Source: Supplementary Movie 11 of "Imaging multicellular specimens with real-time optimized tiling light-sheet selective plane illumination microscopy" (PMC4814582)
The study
The authors build a light-sheet microscope that quickly tiles a small, thin light sheet across the image plane, and test it on live C. elegans and zebrafish embryos. One application is the left-right symmetry breaking of the early C. elegans embryo.

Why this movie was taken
It follows individual cells of one live, otherwise untreated C. elegans embryo. The strain appears to be OD95, with GFP::PLC∂ PH (membrane) and H2B::mCherry (nucleus); the caption's cross-reference to another movie seems misnumbered, so this rests on the linked figures. Those figures render only the membrane signal. Cells were segmented by computer; colours are added to tell cells apart and are not different reporters. The four panels show the same embryo volume from four orthogonal directions (which panel is which is not stated). The 61 frames are the first 61 time points, 30 s apart, about 30 min in all. Imaged in water at 20 °C. No clock or scale bar is visible in the frames supplied.

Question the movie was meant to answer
How do the shape, position and contacts of each cell change over this period of early development?

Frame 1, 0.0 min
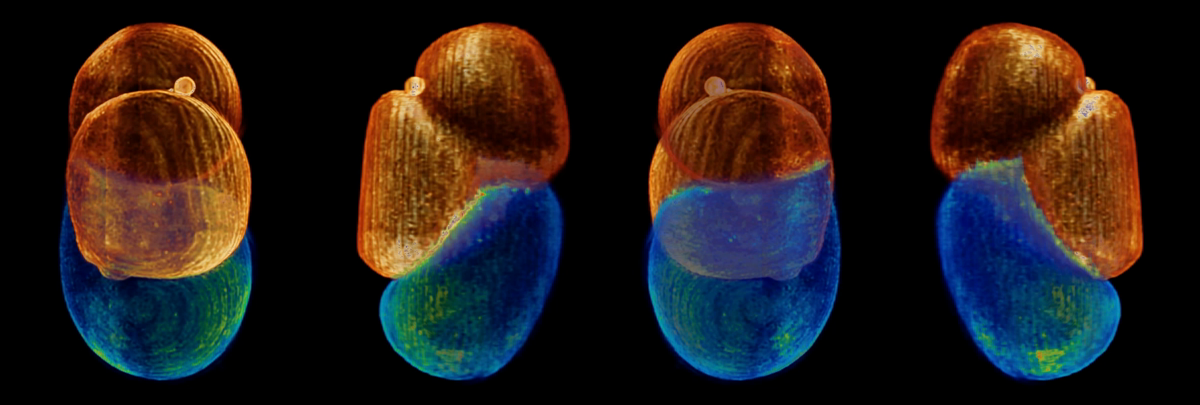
This C. elegans embryo is at the three-cell stage, or just reaching it: the founder cell AB has cleaved into two lobes, while its germline-lineage sister P1 is still a single cell. The cell at one end is ABa, the side-lying one ABp and the cell at the opposite end P1. The nuclear marker, shown in a companion movie of this embryo, has late-mitotic chromatin in both AB daughters and a metaphase plate in P1, as expected if P1 lags AB by a few minutes. A small body in the cleft between the AB daughters carries condensed H2B there, so it is a polar body, probably the second one; another H2B-bright body outside ABa marks the anterior pole.

GFP::PLC∂ PH binds PI(4,5)P2 and so outlines each plasma membrane. Within the eggshell, cells that divide must also find room, so spindle orientation, cortical tension and adhesion together set who touches whom. Those contacts matter: in other work, P1's daughter P2 signals to ABp through Notch and to its sister EMS through Wnt. Later, chiral cortical flows skew the ABa and ABp divisions and break left-right symmetry (PMC4269833), which the study probes.

Already ABp lies to one side, presumably the future dorsal side, and meets P1 along a long oblique face, while ABa keeps a shorter contact with P1. The embryo therefore has a visible second axis, but P1 is elongated and shows no cleavage furrow.

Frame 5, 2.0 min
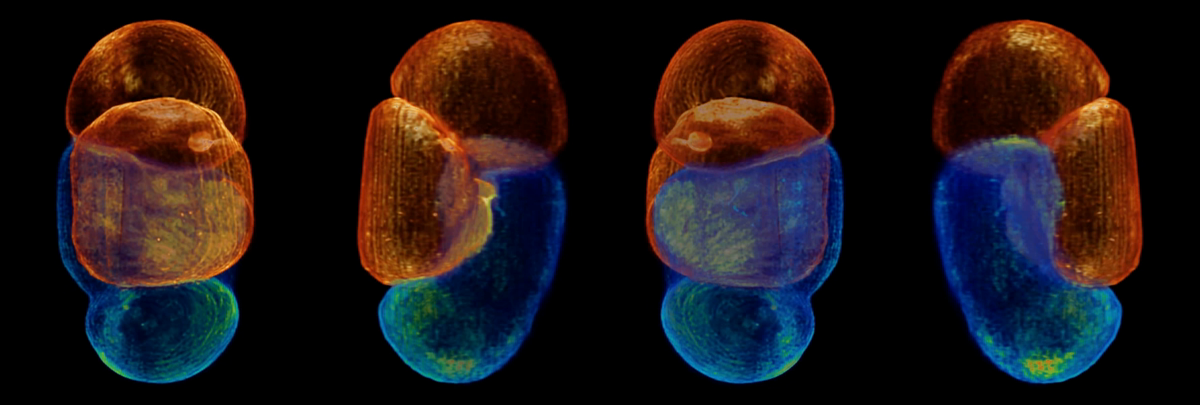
P1 has begun to divide, and unequally. By 1.5 min its flanks pinch in slightly, and by 2.0 min a clear waist separates a smaller rear lobe, probably the future P2, from a larger front portion, the future EMS. No completed partition is visible. In other work, PAR polarity shifts P1's spindle rearward, and an actomyosin ring then tightens where the spindle specifies. The notch is on both flanks, while the side away from ABp stays smooth in profile, so the furrow may be advancing unevenly around P1.

P1 also lengthens toward ABa, and its face against ABp changes from a straight slant to a cup around ABp's bulging surface. P1 probably yields as it stretches within the confining eggshell.

ABa spreads outward over ABp's shoulder and their cleft closes. The presumed polar body moves from its outer edge to between them and flattens, consistent with adhesion widening the contact around it; uptake by either cell is not shown.

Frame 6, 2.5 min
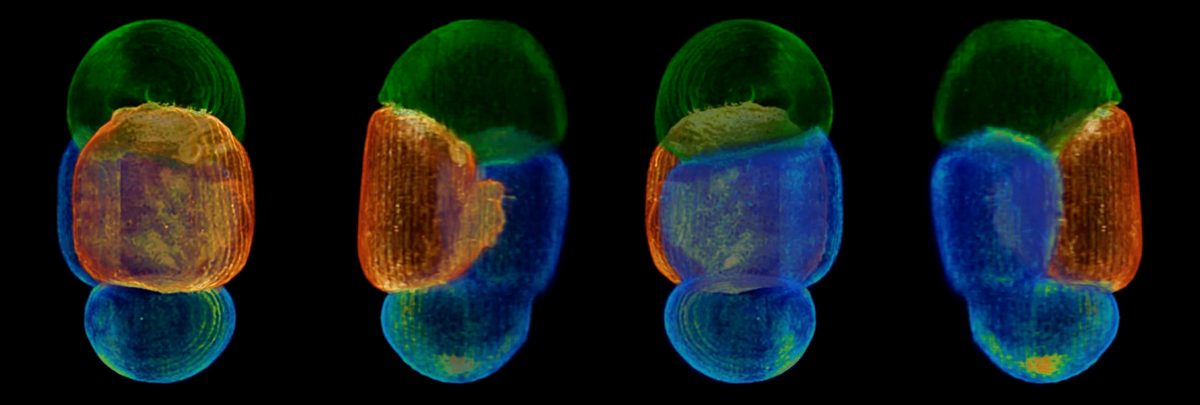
P1's cleavage furrow now appears to run right around the cell. On the side away from ABp, where the profile was smooth at 2.0 min, a distinct step now separates the two lobes, so the lagging side has begun to ingress. This supports a contractile ring that started unevenly, perhaps because contact with ABp or the eggshell alters cortical tension locally. The rear lobe, probably the future P2, is rounding up as the smaller part. No complete partition shows, and P1 is still rendered as one cell.

ABa and ABp press more closely together: the notch at their outer edge becomes shallower and ABp's domed shoulder flattens against ABa, as expected if adhesion spreads after division. They are now coloured as separate cells; that is a segmentation choice and does not time AB's abscission. The same change may explain the contact's rough edges. The polar body stays trapped within this contact; although it looked stalked at 2.0 min, the condensed H2B it carries in a companion movie of this embryo rules against a midbody remnant.

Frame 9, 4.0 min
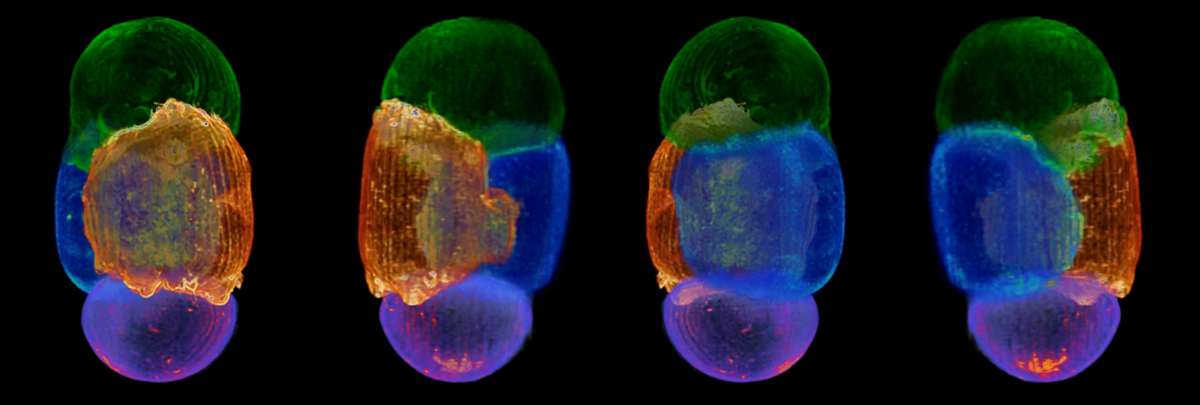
P1 has effectively split into EMS and the smaller germline cell P2, bringing the embryo to four cells. By 3.0 min P2 is a rounded body with a continuous curved membrane domed toward EMS, so the furrow went from first pinch to apparent partition in about 1.5 min. P2's separate rendering at 4.0 min is a segmentation choice and does not time abscission.

ABp then becomes active at its edges. Its smooth margin against P2 puts out small knobs at 3.5 min and a scalloped fringe overlapping P2 by 4.0 min; its margin on ABa roughens too. These are probably actin-driven protrusions widening adhesive contacts, although segmentation of shared membranes can fray such edges. The flap on EMS keeps changing outline, so it is less certain. In other work, P2's Delta-like ligand APX-1 activates GLP-1/Notch in ABp across this contact.

ABp also draws in along one flank, exposing more ABa and EMS there. Whether this is early chiral skew cannot yet be told.

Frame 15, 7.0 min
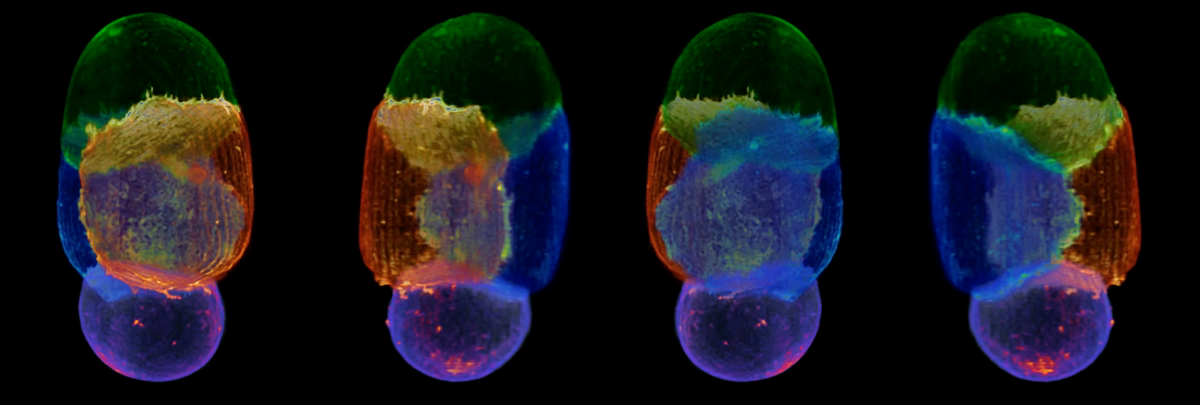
The four cells are settling into broader, smoother contacts, with no new division visible. ABp's flap on EMS, uncertain earlier, persists and widens until about 5.5 min; then the notch beside it fills, the flap draws back and one nearly straight margin remains by 7.0 min. That supports a transient spreading protrusion, probably actin-driven, and weakens early chiral skew as the explanation for the bare flank.

ABa sends a rounded lobe over EMS on the opposite flank, which swells until 5.5 min and flattens into a smooth dome from 6.0 min, while ABa and EMS meet more widely. Adhesion is probably outcompeting cortical tension at these contacts, while the eggshell limits outward bulging. ABp's margin on ABa straightens but keeps fine spikes, which may be filopodia or segmentation fraying. P2 instead rounds up and ABp's scalloped edge on it smooths, so P2 probably regains cortical tension after cytokinesis. Bright PH puncta dot P2's free surface, perhaps membrane folds or vesicles.

ABp is probably engulfing the polar body. The body lay in the ABa–ABp contact through 5.0 min, then from 5.5 min is rendered with ABp alone and sits clear of ABa's edge. In other work, AB blastomeres normally take up the second polar body about 5 ± 2 min into the four-cell stage (PMC11581207), which fits.

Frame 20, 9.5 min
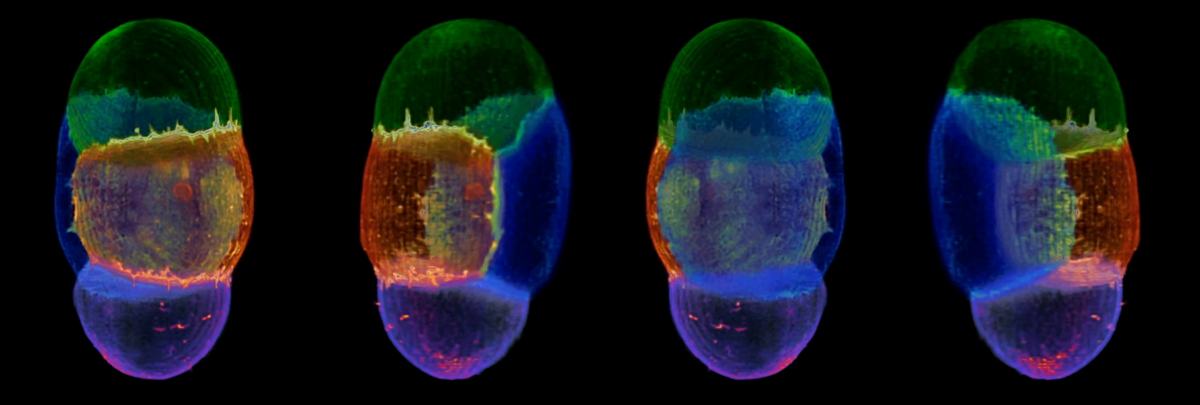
P2 gives up its rounded shape and spreads onto ABp and EMS. Its neck fills mainly from 8.0 min, and by 9.5 min it is a dome against a broad, flatter base. The rounding at 7.0 min was therefore transient. As cortical tension falls after cytokinesis, adhesion and eggshell confinement probably win, giving P2 a wider face for signalling to both neighbours.

At the other end the contacts are traded as ABa and ABp enter mitosis. A companion movie of this embryo shows their chromosomes condensing from about 7.5–8.0 min into distinct threads by 9.5 min, while EMS and P2 stay in interphase. Over the same time ABp's margin draws back from ABa, shrinking a deep slanted contact to a shallow, more transverse band, and EMS's margin advances along ABa, clearest by 9.0–9.5 min. ABp and EMS also press together more broadly. Rising cortical tension in the two prophase cells would straighten their shared face and let the softer EMS spread. Spikes that lengthen on ABp's retreating edge at 9.0–9.5 min could be retraction fibres, alongside the filopodia or segmentation fraying considered earlier. No furrow is visible.

The polar body keeps its shape near ABp's face on EMS, clear of ABa's edge, as expected after uptake by ABp.

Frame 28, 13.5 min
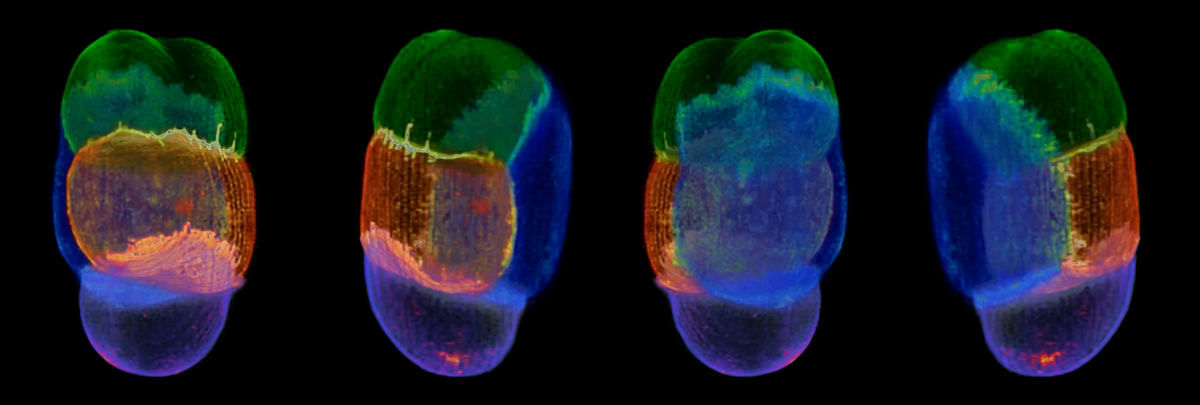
ABa is now dividing. It stayed a smooth dome through 13.0 min, then within one frame a cleft opened at its anterior tip and split it into two side-by-side lobes. In a companion movie of this embryo, ABa and ABp align their chromosomes by about 12 min and both enter anaphase at 13.0 min, with ABa's spindle lying across the embryo's long axis. ABa is still rendered as one cell and no partition is visible. The lobes, presumably future ABal and ABar, already differ in anterior reach. This may be the first sign of the chiral skew seen in other work, but one frame cannot separate it from crowding.

ABp shows no furrow yet although its chromosomes are separating, and its outline tilts: its margin on ABa, transverse by 11.0 min, now slopes the other way, and its face on P2 becomes oblique, so ABp is probably elongating in anaphase. Its long spikes stay as that margin recedes, favouring retraction fibres. The polar body lies within ABp's cytoplasm, just off the EMS face.

Before this, EMS kept spreading along ABa, mostly by 11.0 min. P2 steadily widened its contact with ABp, while its exposed dome narrowed and its neck reappeared by 13.0 min, so its filled-in shape was not lasting.

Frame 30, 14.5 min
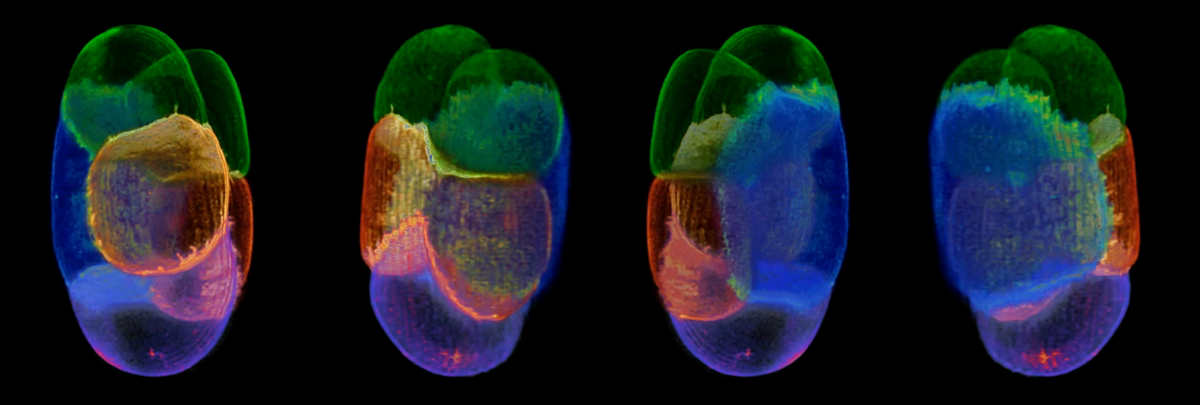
ABa's cleft deepens across the cell, and ABp now divides as well, so the two AB daughters are cleaving less than a minute apart, which fits their shared cell-cycle timing in other work. ABp is indented on its ABa side at 14.0 min; by 14.5 min a bulging lobe reaching forward beside ABa stands apart from a more posterior lobe. Its earlier tilt was therefore probably mitotic elongation. Both cells remain rendered as single cells, so completed cytokinesis is not shown.

The two pairs are offset along the long axis in the same sense, with the lagging lobes on the same flank. This strengthens chiral skew as the explanation, probably from cortical flows turning the spindles, but crowding could contribute and no flow is visible here.

P2 pushes a peaked contact into the groove between ABp's lobes, and its neck fills again. ABp's long spikes largely disappear as its lobes round, as retracting fibres would. EMS shows no furrow.

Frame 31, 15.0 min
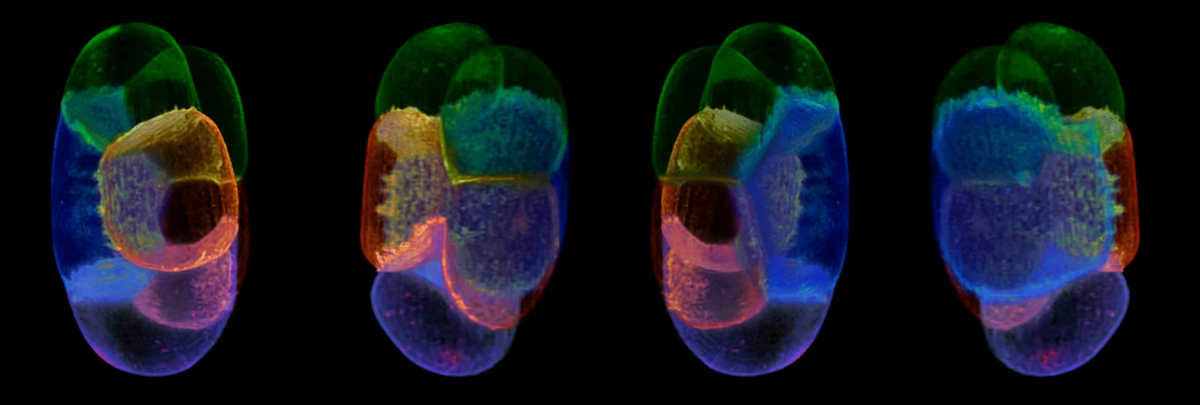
ABp's furrow has cut much deeper. Contacts with ABa, EMS and P2 now frame one round, sharply bounded, contact-free window about 9 µm across between its lobes. It is most likely the cytoplasmic opening inside the contractile ring, because neighbours have filled the furrow everywhere else, although a new sister-to-sister face drawn without a membrane would look similar. The window lies off-centre, away from EMS, so ingression may be deepest on the EMS side. Both lobes are rendered as one cell, so abscission cannot be judged.

ABp's leading lobe also rounds and narrows. Its margin draws back from EMS and leaves a fringe of short spikes, as retracting fibres would, probably because tension rises while the ring closes. P2 fills space under the lobes and now contacts the leading lobe along a broad band.

The skew holds: ABp's leading lobe sits beside ABa's lagging one. Taking EMS as ventral, and if the views are not mirrored, the leading lobes lie on the embryo's left, as future ABal and ABpl do in normal embryos. EMS and P2 show no furrow.

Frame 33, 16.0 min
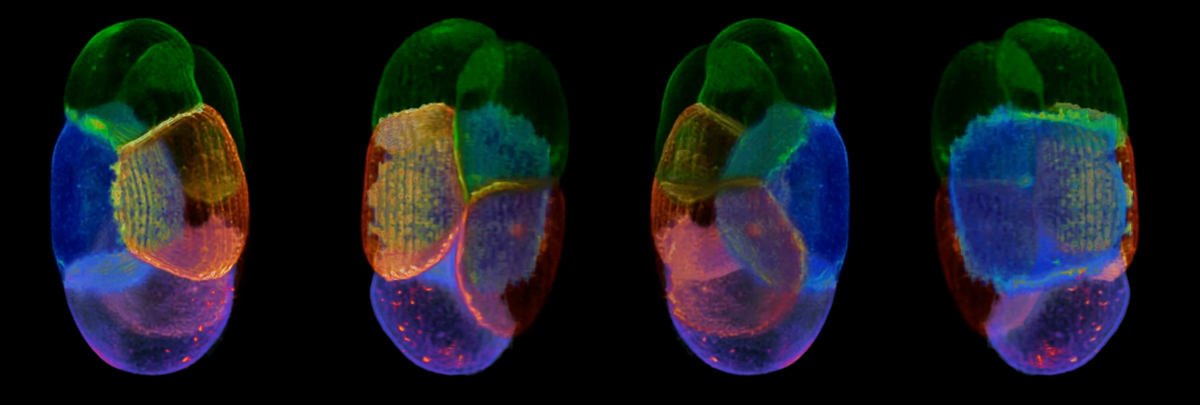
ABp is closing the last gap between its lobes. The contact-free window shrinks from about 9 µm across at 15.0 min to 6 µm at 15.5 min and under 4 µm by 16.0 min, while ABa and P2 extend toward each other from either side. A cytoplasmic opening closing with the ring fits this better than a sister face, which should widen, and the two minutes or so since ABp first indented is a plausible time for ring closure. Abscission is not shown.

The cells also slide around the long axis, mostly from 15.5 to 16.0 min. ABp's lagging lobe (presumed ABpr) advances over EMS on one flank, its leading lobe (presumed ABpl) edges dorsally, and EMS shifts toward the leading side, exposing more of ABpr and ABa. The opposed movements suggest rotation added to the anterior–posterior skew. Chiral cortical flow could drive it, but so could repacking in the eggshell or a roll of the whole embryo.

P2 again shows scattered bright PH puncta on its exposed surface, as it did soon after birth; they could be PI(4,5)P2-rich folds or vesicles. Neither P2 nor EMS shows a furrow, though EMS, in a companion movie of this embryo, already has condensed chromosomes.

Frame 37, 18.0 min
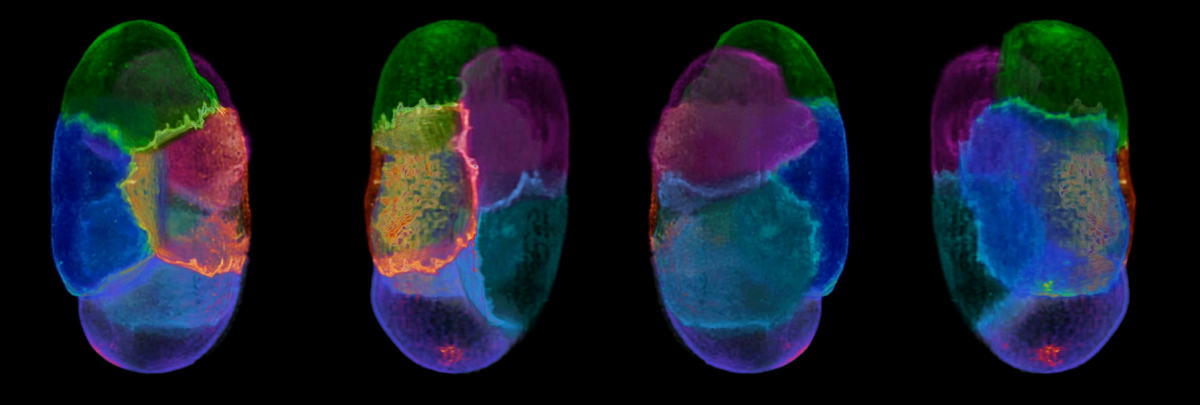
The daughters of ABa and ABp have effectively separated, giving six cells: ABal, ABar, ABpl, ABpr, EMS and P2. All four are rendered separately from 17.0 min, a segmentation choice that does not time abscission. The skew is now built into contacts: lagging ABar meets leading ABpl broadly, as in normal embryos. ABpl and ABpr also build their sister face. They touch only around a small gap at 17.0 min; by 18.0 min a broad shared patch has opened between ABar's and P2's contacts and most of the gap has filled, as expected if sisters adhere again once their ring has closed.

ABpl's smooth margins become toothed, first against P2 and ABal, then against ABar by 18.0 min. This resembles the post-cytokinesis spreading seen in ABp, probably actin-driven, though segmentation may fray the edges. Its face on EMS turns edge-on in side view but stays broad from other directions, so it reorients rather than detaches.

EMS extends posteriorly over P2's flank without a clear furrow. It is elongating in anaphase: in a companion movie of this embryo its chromosomes part along the long axis from 17.0 min. P2's scattered PH puncta disappear, leaving the patch at its posterior pole that flickers from frame to frame and was already present on P1.

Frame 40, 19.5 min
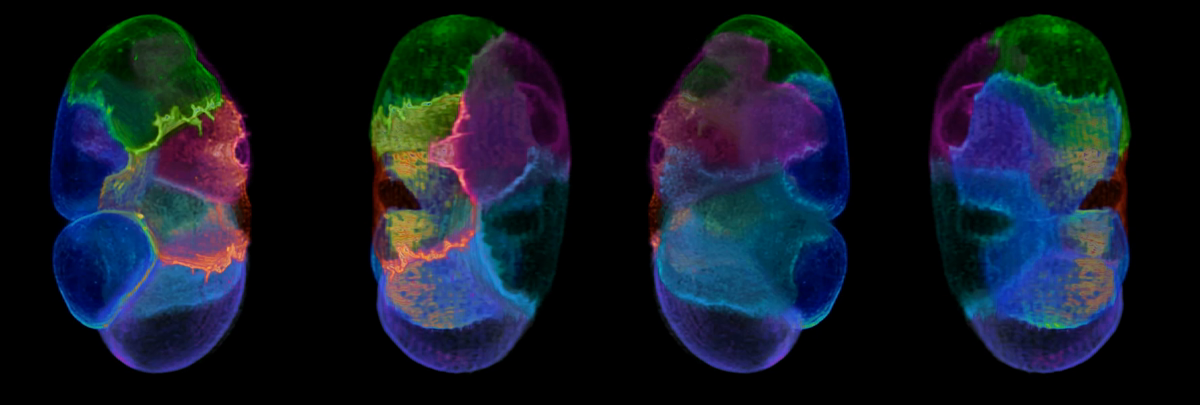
EMS is now dividing along the embryo's long axis, following the anaphase elongation seen before. Its exposed ventral surface dimples by 18.5 min and is a sharp cleft by 19.0 min. By 19.5 min the cleft separates an anterior lobe, presumably future MS, from a rounded posterior lobe, presumably future E. The furrow looks one-sided, cutting inward from the free ventral surface, where no neighbour restrains it. It exposes a wedge of ABpl by 19.0 min and a clear gap over ABpr by 19.5 min. EMS is still rendered as one cell, so cytokinesis is unproven.

The E lobe widens its contact with P2, mostly by 19.0 min. In other work, Wnt and MES-1/Src signals from P2 turn this spindle onto the long axis, and the daughter touching P2 becomes gut precursor (PMC11030239); here only the contact and division axis are visible.

ABal's teeth on ABpl lengthen, supporting protrusive spreading after cytokinesis. A small round gap also opens in the ABar–ABpl contact at its dorsal edge by 19.5 min. The PH patch at P2's pole dims, as it has before. P2 shows no furrow, although in a companion movie of this embryo its chromosomes line up by 19.5 min.

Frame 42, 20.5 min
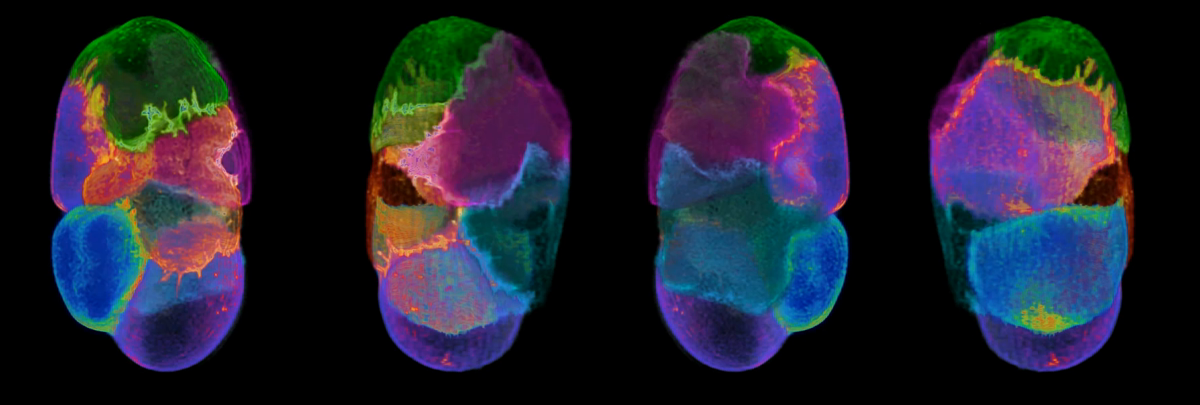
EMS has effectively divided, giving seven cells: ABal, ABar, ABpl, ABpr, the anterior daughter presumed MS, the posterior daughter presumed E, and P2. Rendering them separately at 20.5 min does not itself time abscission, but the cleft deepened before it, and the sisters now press together: the gap exposing ABpr between them narrows by 20.0 min and the outer notch tightens, as expected if adhesion spreads while cortical tension falls after cytokinesis. A wedge of ABpl stays exposed on the other flank, so the closure is uneven.

MS also spreads against its neighbours. ABar's bare patch beside it shrinks at 20.0 min and is gone by 20.5 min, and MS's rounded contact with ABpl extends ventrally. Spikes along the MS–ABal margin appear at 20.0 min and then lengthen, probably protrusions, though the new segmentation could sharpen them. ABpl's teeth on P2 lengthen too.

P2 again shows scattered PH puncta but no furrow. Its chromosomes, in a companion movie of this embryo, are still lined up at metaphase, so it lags EMS by about 4 min, as its slower cycle predicts from other work.

